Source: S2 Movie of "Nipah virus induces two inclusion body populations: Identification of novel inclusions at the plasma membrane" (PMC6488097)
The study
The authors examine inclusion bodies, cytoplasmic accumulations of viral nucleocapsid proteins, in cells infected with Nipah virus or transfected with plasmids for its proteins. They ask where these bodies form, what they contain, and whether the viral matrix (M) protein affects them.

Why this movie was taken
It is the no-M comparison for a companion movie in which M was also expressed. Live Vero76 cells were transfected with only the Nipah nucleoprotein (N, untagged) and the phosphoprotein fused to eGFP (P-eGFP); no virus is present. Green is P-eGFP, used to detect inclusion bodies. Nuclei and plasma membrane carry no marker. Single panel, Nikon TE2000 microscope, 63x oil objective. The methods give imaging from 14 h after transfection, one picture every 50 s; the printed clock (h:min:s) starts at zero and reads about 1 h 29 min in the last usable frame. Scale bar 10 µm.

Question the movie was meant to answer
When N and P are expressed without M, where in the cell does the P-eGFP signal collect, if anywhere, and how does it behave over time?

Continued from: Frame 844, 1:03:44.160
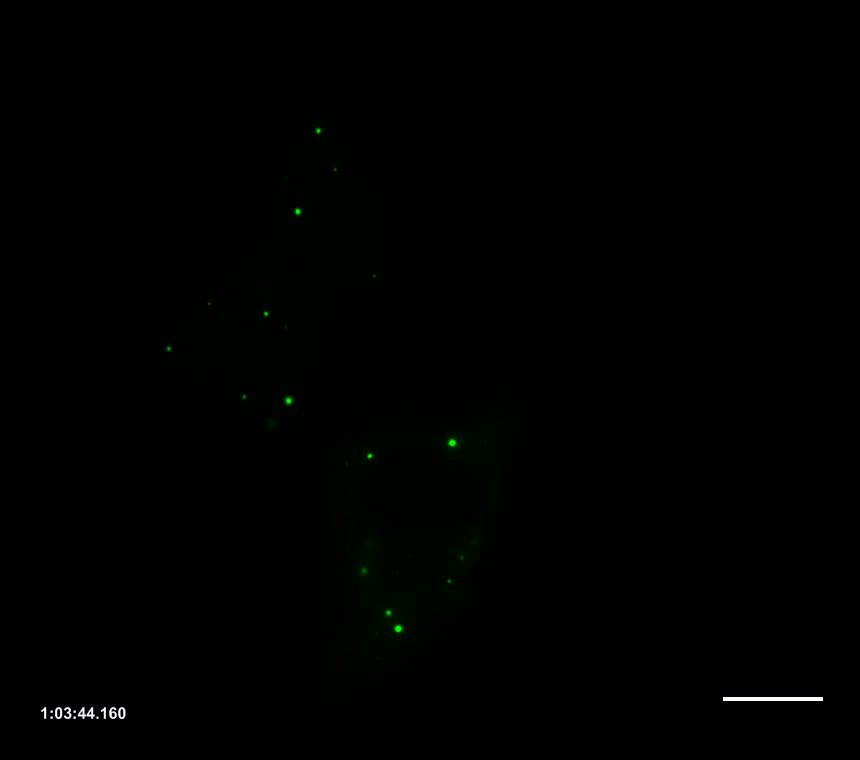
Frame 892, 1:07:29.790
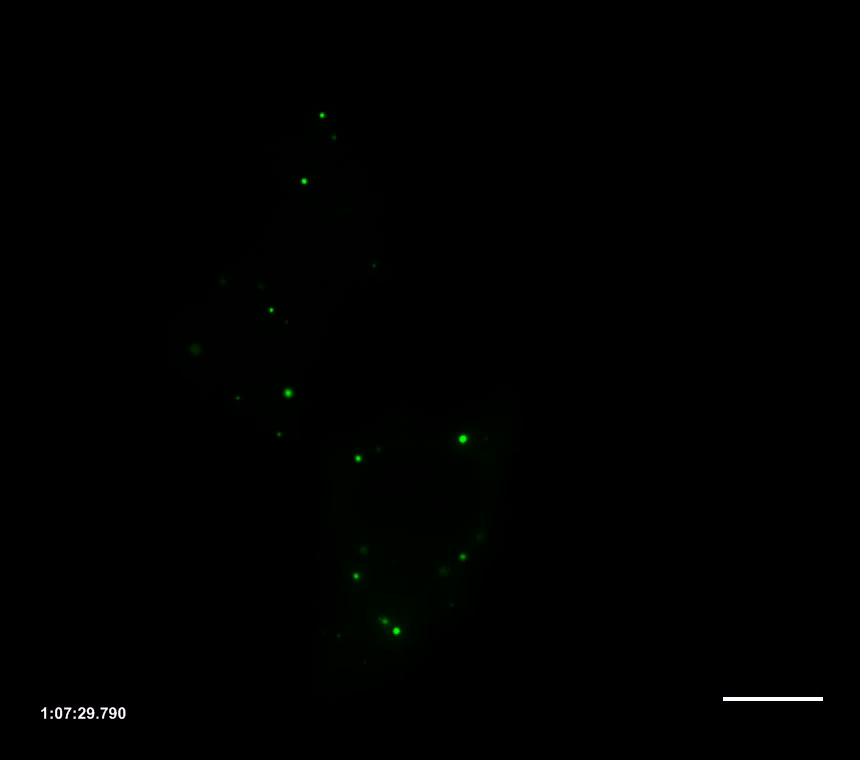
N–P bodies keep meeting without fusing, so encounters still greatly outnumber mergers. The lowest pair overlaps again at about 0.9 µm by 1:04:32, reopens to nearly 2.5 µm by 1:06, then narrows to about 1.5 µm. This repeat strengthens the case for passing at different depths, though gel-like surfaces remain possible. A much fainter punctum now seems to adjoin the smaller partner, which looks slightly elongated; contact is unresolved.

Across the probable nucleus from the long-lived single body, a faint punctum probably passes a brighter one, starting on its outer side and ending about 2.3 µm away on the other. Shedding of a small body could look similar.

In the dim neighbour, the two brightest bodies at its far end shift together by roughly 1.5 µm, away from this cell, in the last 44 s, while most others there barely move. Shared displacement suggests regional cytoplasmic flow or movement of that cell end rather than independent diffusion. On its flank, a body drifts nearly 3 µm inward as it defocuses. Without M, movement remains local and uncoordinated overall.

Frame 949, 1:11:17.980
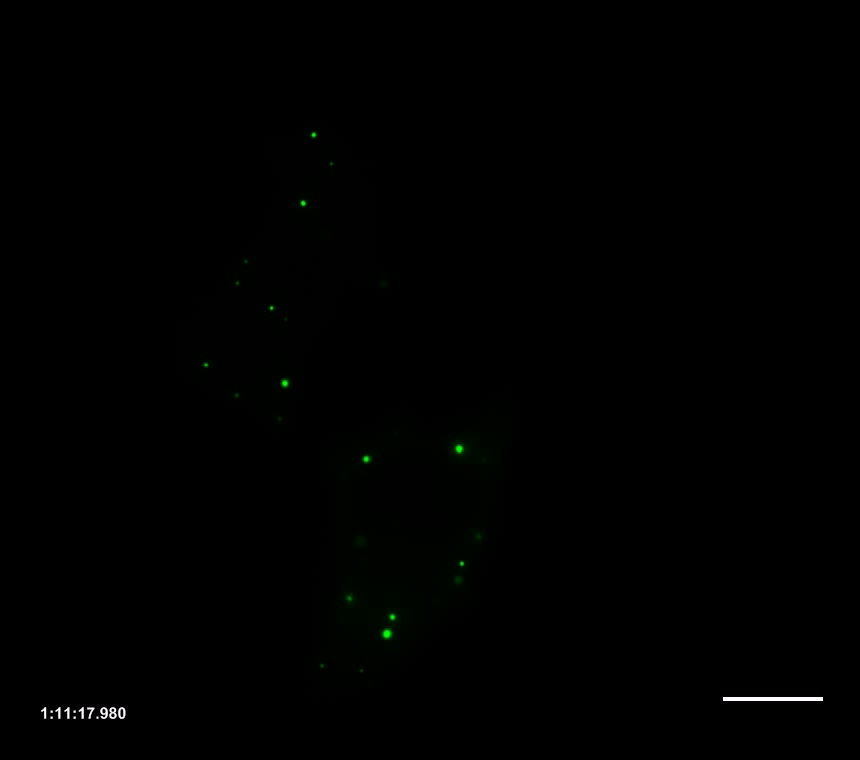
N–P bodies still meet without fusing, including when focus suggests similar depth. The lowest pair overlaps a third time, at about 0.8 µm near 1:09, then reopens to nearly 2 µm within 46 s and holds there while reorienting. Repeated return to such close range suggests shared confinement in crowded cytoplasm or weak adhesion. On the right side of the lower cytoplasm, two bodies come to about 1.3 µm, yet remain separate even when both are sharp at 1:09:46.

In the dim neighbour, the two bright far-end bodies return about 2 µm toward this cell, but in different steps. This weakens my earlier suggestion of regional flow; independent motion along a common axis, perhaps cytoskeletal tracks, fits better. A faint punctum there passes within about 1.2 µm of the outermost body without joining it.

A body at the nuclear margin blurs to a disc, then recovers a compact point, consistent with a depth excursion rather than swelling and shrinking. The long-lived single body persists. Without M, the bodies stay dispersed.

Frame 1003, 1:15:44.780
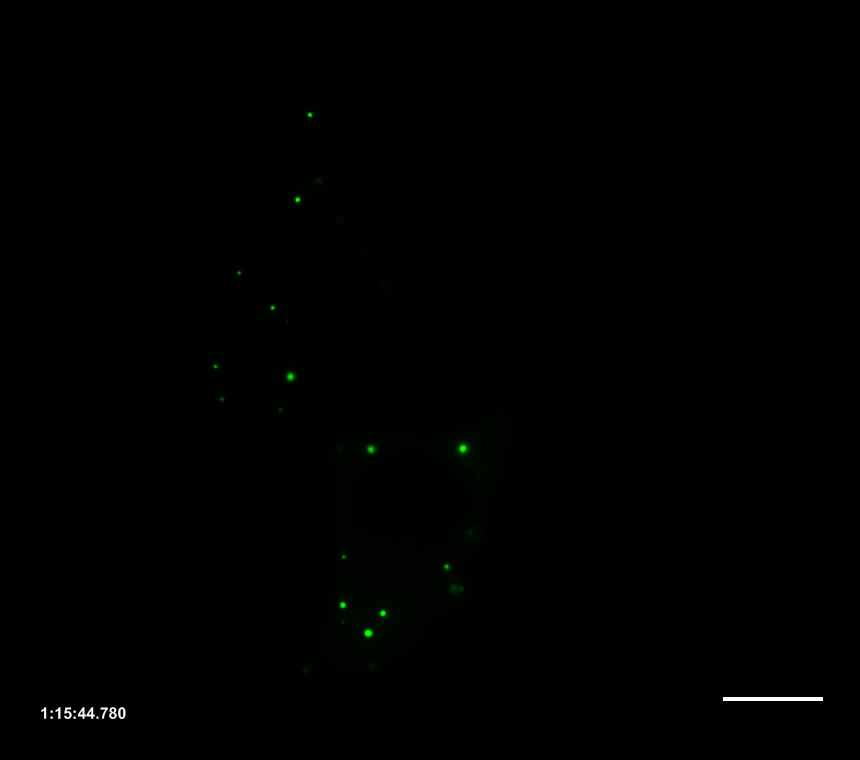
N–P bodies in the neighbour probably coalesce while the lowest pair makes a prolonged close approach without fusing. In the neighbour, two faint puncta 2.4 µm apart at 1:11:17 give way within 43 s to one lying between their former positions, which then stays single. The survivor is brighter than either, and its total P signal matches their sum, so coalescence fits better than one leaving focus, though contact was not caught.

The lowest pair sits about 1.1–1.2 µm apart from 1:12 to 1:13:29, with both bodies sharp and resolved, then separates to about 2.5 µm by 1:15. Repeated return and escape fits shared confinement or stirring better than strong adhesion. The neighbour's outermost body moves about 2 µm outward, mostly in the first 43 s, while its nearest bright neighbour shifts much less, again favouring independent motion.

In the lower cytoplasm, a long-blurred disc disappears as a sharp point appears nearby, probably the same body changing depth. On the opposite side, a small point overlaps a blurred disc, probably at another depth. The long-lived nuclear-flank body persists; without M, the bodies remain dispersed.

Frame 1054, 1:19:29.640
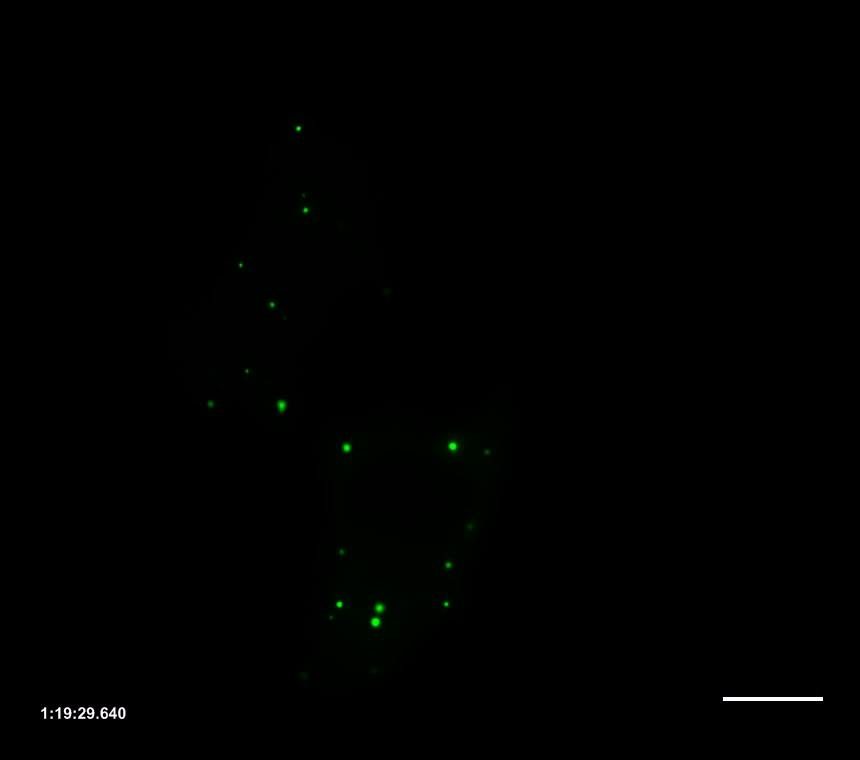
In the neighbouring cell, an N–P body has met its faint companion, producing the most sustained contact-like shape so far. The larger body travels about 3 µm toward its smaller partner. Their separation falls from 3.4 µm to 2, then 1.2, and to about 0.5 µm by 1:18. They remain a lobed body to 1:19:29, the small lobe shifting around the larger. Early coalescence or adhesion is plausible, but earlier overlaps came apart, and the shape has not rounded up.

On the same cell's flank, one small body probably jumps about 3.5 µm inward within 44 s after moving little for several minutes. Such a burst suggests a brief motor-driven run or local flow, though identity is inferred.

The lowest pair stays near 2 µm before narrowing to 1.5 µm, still separate. On the opposite side, the blurred disc sharpens into one small body while the point over it is lost, by defocus or merger. The long-lived body stays single as a faint punctum approaches to 2 µm and recedes. Without M, movement remains local.

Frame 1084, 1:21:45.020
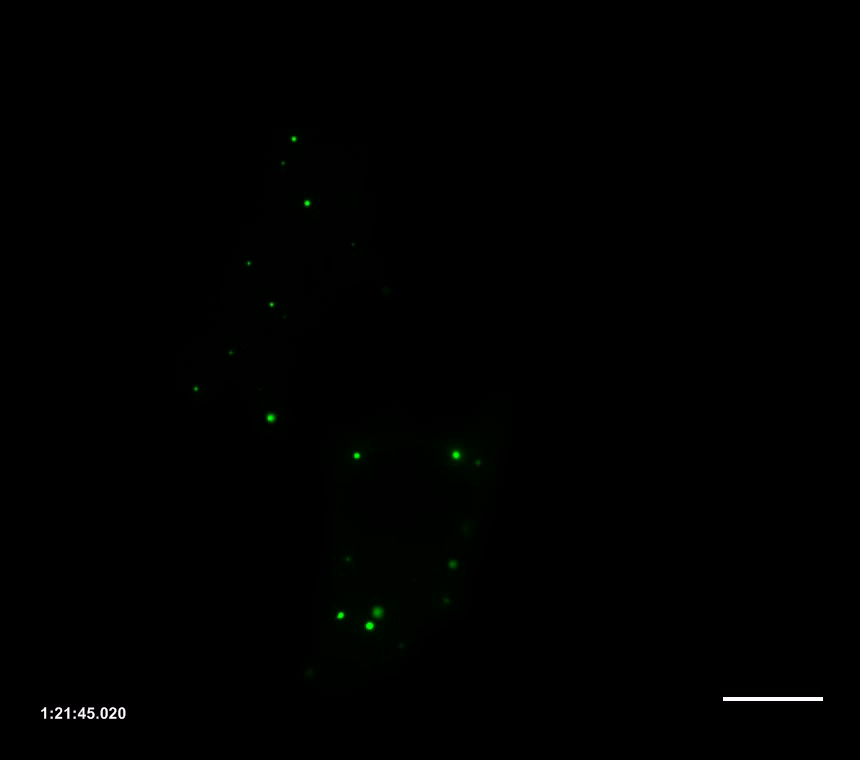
In the neighbouring cell, the N–P body and its small partner stay together and finally appear as one, but whether they have fused is not shown. The small lobe shifts around the larger body, and both move more than 1 µm together by 1:21, which favours adhesion or a shared tether over chance overlap. They are still distinct then, about 0.6 µm apart, and one compact, nearly round body remains at 1:21:45. It keeps the pair's combined P signal, so the partner is probably still there, either merged or hidden directly above or below; at 1:20:17 it was sharp against a blurred larger body, which favours some difference in depth.

In the lower cytoplasm, a faint punctum closes on a brighter body from about 1.6 to 0.8 µm, and then that body looks slightly elongated: contact, fusion unproven. The lowest pair stays 1.3–1.8 µm apart as the larger body blurs, supporting different depths.

At the neighbour's far end, a faint punctum probably jumps over 2.5 µm within 43 s, another burst of motor-driven or stirred movement. Without M, the bodies remain dispersed.

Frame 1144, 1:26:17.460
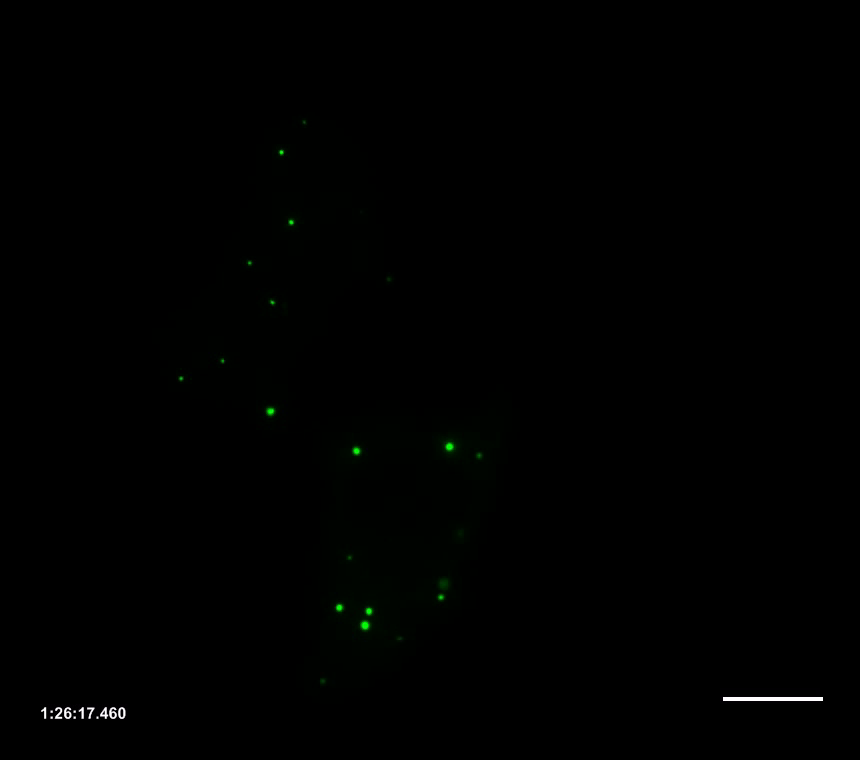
N–P bodies keep sorting into brief contacts and occasional possible mergers. The neighbour's body shows its small lobe again at 1:23:14, so the pair had not fused. From 1:24 a single compact body is seen, but its total P signal drops by about a fifth as the lobe vanishes and recovers by 1:26, whereas a nearby body holds steady. A partner moving out of focus and back fits this better than fusion. In the lower cytoplasm, the slightly elongated body becomes round and stays so; its faint companion does not reappear and its signal holds at the pair's sum, a more plausible merger, with contact still unresolved.

The lowest pair remains unfused at about 1.4–1.9 µm even as the blurred body sharpens. Depth alone therefore cannot explain their separation now; a lateral gap persists. On the right side, two bodies close from 3.7 to 1.4 µm but differ in focus. At the neighbour's far end, a faint punctum probably passes within 1 µm of a brighter one and ends almost 4 µm away, unfused. The long-lived body persists. Without M, bodies remain scattered.

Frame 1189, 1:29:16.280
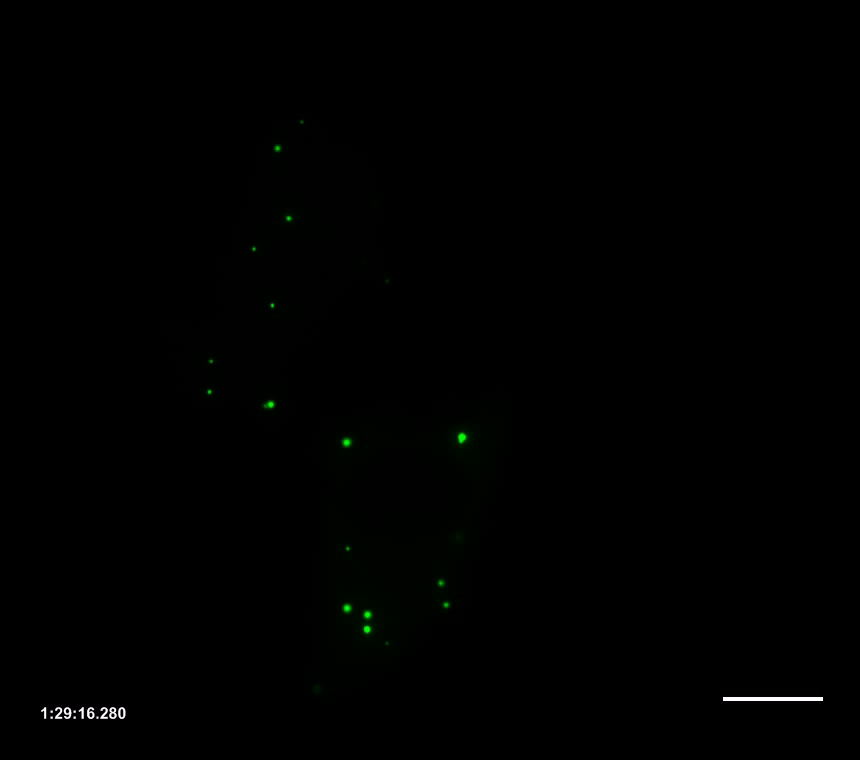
N–P bodies are still finding partners, but the neighbour's most persistent pair remains unmixed. There, a small lobe shows beside the large body by 1:28:32, and the two stand resolved about 0.6 µm apart at the end. Probably the same pair, they have stayed together since about 1:18, which favours adhesion or shared tethering over liquid merging.

The long-lived body on the nuclear flank meets a new partner. A faint punctum approaches it from about 3 to 2 µm, then within the last 44 s is replaced by a short lobe on that body, with a combined P signal equal to the two together. Contact or close overlap is likely; fusion is untested. The lowest pair fluctuates between 1.4 and 2.1 µm, and the right-side pair reopens to 2.2 µm with both in similar focus.

After nearly 90 min without M, P-eGFP remains in discrete cytoplasmic bodies that wander locally, occasionally probably merge, and show no common destination. Without a membrane marker, membrane association cannot be judged.

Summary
Nipah N and P are sufficient here, without other viral proteins, to give P-rich cytoplasmic bodies, probably built by multivalent N–P contacts. At 0:00 two cells hold dim P-eGFP and about ten faint puncta. By 1:29 about twenty bodies are visible, many brighter, through assembly from the diffuse pool, recruitment, occasional coalescence and some refocusing. P-eGFP spares the probable nucleus throughout.

Bodies mostly move about half a micrometre to a micrometre between pictures, with rare faster excursions such as the 6–7 µm passage around the nucleus (13.5–16 min). Probable mergers, in which one body carries about the summed signal of two, occur at 3:00–3:45, 30:46–31:29, 37:30–39:00, 42:45–43:30 and 1:11:17–1:12. The clearest, at 42:45–43:30, leaves a larger nuclear-flank body that persists; by 1:29 it carries a short new lobe. Most encounters fail: the lowest pair overlaps near 1:02, 1:04:32 and 1:09, each partner keeping its own signal through the first overlap, yet stands apart at 1:29. Bodies therefore grow by local encounter and supply, without visible gathering at one place.

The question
Without M, P-eGFP collects in discrete, roughly round bodies scattered through the cytoplasm, some beside the probable nucleus and others several micrometres away. The bodies become more numerous and brighter, move locally in mixed directions, and occasionally appear to merge. They do not converge on one site; in the brighter cell their mean distance from the nuclear centre stays near 10–11 µm. The frames at 0:00, 0:48, 1:02:15, 1:15:44 and 1:29:16 show this.

In the companion movie with M, similar round bodies wander, but from about 48 min larger, irregular patches containing both P and M also grow at the cell edge and persist. Nothing like these patches appears here, consistent with M being needed for them. The answer is clear for cytoplasmic bodies and their dispersed behaviour, but partial for location: with no membrane marker and one focal plane, a body over the cytoplasm could lie against the upper or lower membrane. Two cells here and one field there cannot establish generality.

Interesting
1. *Contact without mixing.* The neighbour's large body and its small partner stay together from about 1:18 and are resolved again at 1:29. They may lie at different depths, share a tether, or have surfaces that resist joining. In other work, P in bodies made from Nipah N and P recovers rapidly after bleaching [PMC12711151], which argues against a solid interior. Confidence is moderate for association, low for mechanism. Test with fast 3D imaging, half-body FRAP, and mixing of two P colours.

2. *Uneven movement.* Apparent jumps of 2.5–7 µm interrupt slow drift, suggesting motor-driven runs or cytoplasmic flow. In rabies, nucleocapsids leave viral factories along microtubules [PMC5498545]. Confidence is low to moderate, because identity is inferred between pictures about 45 s apart. Test with subsecond tracking, labelled microtubules and actin, and nocodazole, dynein inhibition or latrunculin.

3. *Bodies grow while the diffuse pool stays level.* In the brighter cell the summed signal of the bodies rises roughly tenfold after the first quarter hour, while diffuse cytoplasmic P-eGFP shows no lasting rise. Mergers alone cannot add material, so new N and P are probably recruited, as expected if condensation holds the dissolved protein near a threshold. Confidence is moderate for growth and low for the level pool, which is close to the darkest displayed values; focus also varies. Test with calibrated z-stacks, whole-body FRAP and cycloheximide: recruitment should slow when synthesis stops, while coalescence could continue.

